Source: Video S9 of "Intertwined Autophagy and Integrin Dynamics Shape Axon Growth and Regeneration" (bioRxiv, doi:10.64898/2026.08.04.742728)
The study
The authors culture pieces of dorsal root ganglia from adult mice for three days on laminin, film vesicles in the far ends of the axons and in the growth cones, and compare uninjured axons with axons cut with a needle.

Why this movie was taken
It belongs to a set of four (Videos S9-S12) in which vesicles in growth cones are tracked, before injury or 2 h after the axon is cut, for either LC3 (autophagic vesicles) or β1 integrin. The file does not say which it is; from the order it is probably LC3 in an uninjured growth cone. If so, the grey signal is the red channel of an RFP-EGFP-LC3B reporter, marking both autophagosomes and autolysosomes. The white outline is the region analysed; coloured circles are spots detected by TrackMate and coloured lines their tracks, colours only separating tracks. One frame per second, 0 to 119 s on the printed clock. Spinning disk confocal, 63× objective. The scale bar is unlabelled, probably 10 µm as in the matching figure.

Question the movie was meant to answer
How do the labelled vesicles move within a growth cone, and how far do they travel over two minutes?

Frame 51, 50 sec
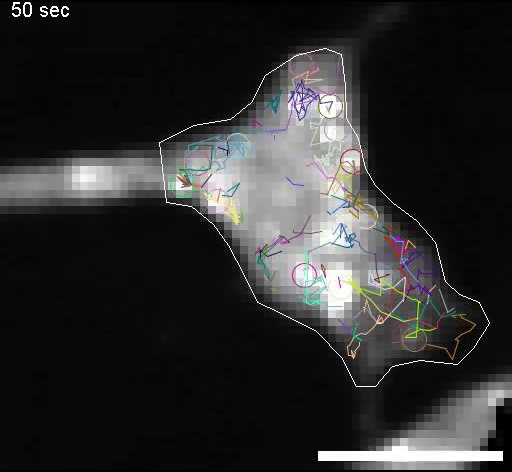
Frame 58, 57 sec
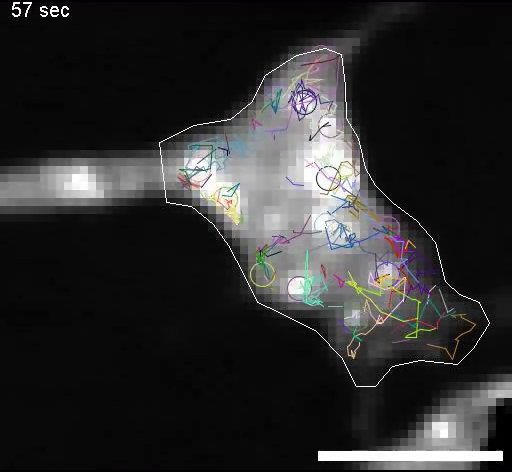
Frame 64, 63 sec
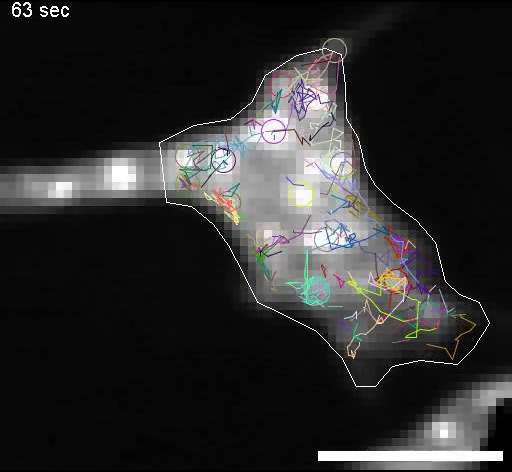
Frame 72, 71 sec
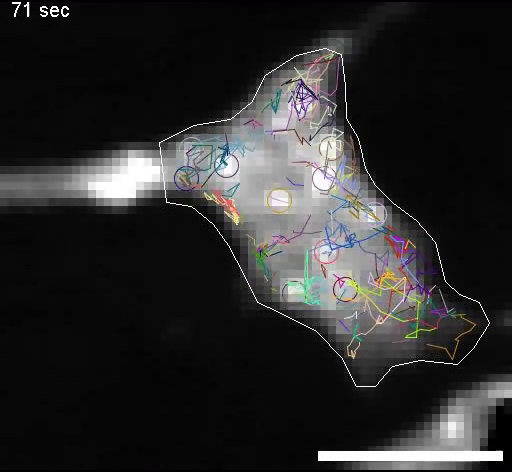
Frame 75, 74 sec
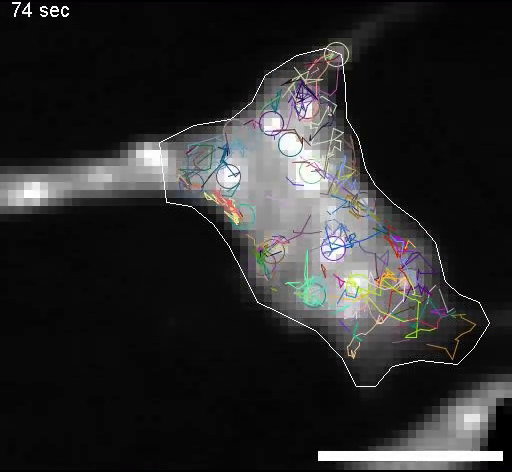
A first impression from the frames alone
Bright cargo may make one continuous circuit through the cone and out into the axon. The notes describe these steps separately, but in order they form a path. The bright patch is in the lower cone at 50 s, the middle at 54 s, up the leading side at 57 s, the upper lobe at 61 s, the lobe's rear side and toward the neck at 63-64 s, just outside the neck at 70-71 s and partly up the shaft by 74 s. Each step follows the last in place and time at roughly motor speeds with pauses. Microtubule loops are known in paused growth cones. I infer that cargo could follow a loop or splayed bundle, first to the leading side and then home, so apparently aimless shuttling would include a directed route. Identity is not tracked from step to step, and resident vesicles contribute at each one.

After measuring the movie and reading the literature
Bright cargo sweep, but identity breaks before exit
In one nerve growth cone, brightness sweeps once in about 20 seconds from the lower part, along the leading side and over the upper lobe to the neck, but an incoming axonal vesicle meets it there and other routes fit nearly as well, so one cargo making the whole trip out of the cone is not shown.

What cannot be decided comes first: nothing in this file labels one cargo or the microtubules, so neither a single travelling cargo nor a loop is tested. What is seen is one event in one cone. Brightness in this LC3-RFP growth cone shifts within 25 seconds from the lower cone to the leading side, the upper lobe, the neck and the axon. Region peaks follow that order, and a kymograph on a curve drawn along the event shows a nearly unbroken diagonal from about 50 to 69 s. The hand-read path is 24.5 µm at a mean of 1.0 µm/s, with one leg near 1.9.

Is it more than chance? The brightest 25-s path from lower cone to shaft starts at 50 s and beats all 95 other starts and all inbound paths. It is matched by 0 of 100 movies with regions shifted in time and 2 of 195 shuffled in 3-10 s blocks, but by 9 of 40 in 15 s blocks. Movement is therefore ordered over several seconds. The particular route is less secure: paths barred from the lobe score 2.56 against 2.65, those also avoiding the leading side 2.43-2.46, and one in five random end-point pairs does as well, partly by reusing this event. Blanking pixels near overlays removes most of the advantage, and with a slower speed limit this window no longer wins. Individually, the first two legs are also equalled by a few other windows.

The weakest joint is the exit. A shaft vesicle present from about 48 s moves toward the cone and merges optically with the neck patch at 69-71 s. Two spots emerge, one leaving and one staying, of similar brightness, so the departing spot may be the axonal vesicle turning back. In the cone the patch is several micrometres wide, partly saturated and joined by residents; summed brightness is not conserved. A relay of several vesicles is the best reading. The curve never closes, so 'circuit' overstates it.

The lobe-first route is seen in 0 of 2 other LC3 cones tested. Both have long chains of other shapes, outbound in S10 and stronger inbound in S1, which suggests ordinary two-way traffic.

The preprint reports continuous traffic into and out of cones with pauses and reversals, and for this experiment plots only maximum track displacement, mean 0.57 µm before cutting. Such short tracks would not reveal a long relay; that is an inference. Known autophagosome transport (PMC9768381) covers most of what is seen. Photoconversion with a tubulin label would decide.

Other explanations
1. Chance chaining of independent bidirectional runs: for, 20% of random end points equal it, lobe-free routes come close, and S10 and S1 also have long chains; against, 2 of 195 short-block shuffles and 0 of 100 region-shifted movies match it. About 30%.
2. Single cargo on a microtubule loop or splayed bundle: for, curved continuous path; against, no tubulin label, curve never closes, no second passage seen. Untested. About 10%.
3. Thickness or cytosolic wave as the lobe changes shape: for, broad patch and diffuse LC3; against, narrow arm at 64-65 s and discrete shaft spots. May contribute at 54-62 s. About 15%.
4. Exit is the incoming axonal vesicle turning back: for, converging shaft track and two post-merger spots; against, passing through looks the same. About 50% for that leg alone (overlaps with the others).
5. Focus, lamp, saturation or overlay artefact: for, saturated patches, overlays weaken the score, a small common dimming at 61-63 s; against, neighbouring axon stays 73-80 and sharpness 0.24-0.30. Under 10% as whole cause.

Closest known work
Nearest opened: the source preprint (vesicles enter and leave cones with pauses and reversals), then PMC9768381 (opened by passages): autophagosomes in axons of primary neurons scored as net retrograde, anterograde, or bidirectional/stationary. Same cargo and outward direction; axonal kymographs, not a route inside a cone. Left as new: one candidate ordered passage through one cone, cargo identity unproven.
Not opened, abstract only: PMC10662051 (vesicles with opposing motors run, pause and reverse in vitro); PMC12772503 (axonal circulation of dense core vesicles); PMC7375809 (RAB-11 endosomes in a worm dendritic growth cone). Microtubule loops in paused cones are recalled knowledge; two searches found no LC3 cargo tracked round one, which is not proof of absence.

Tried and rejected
Frame duplication and focus or lamp changes as whole cause. Mass balance: cone and shaft totals fall at 61-62 s without a matching gain, and saturation prevents accounting. Region lag correlations over the whole movie are weak, about 0.2-0.27 at best, and lower cone to middle shows no clear short-lag peak. Spot brightness before and after the shaft merger does not decide identity. First S10 test had only 6 shaft px and was discarded, repeated in a check.

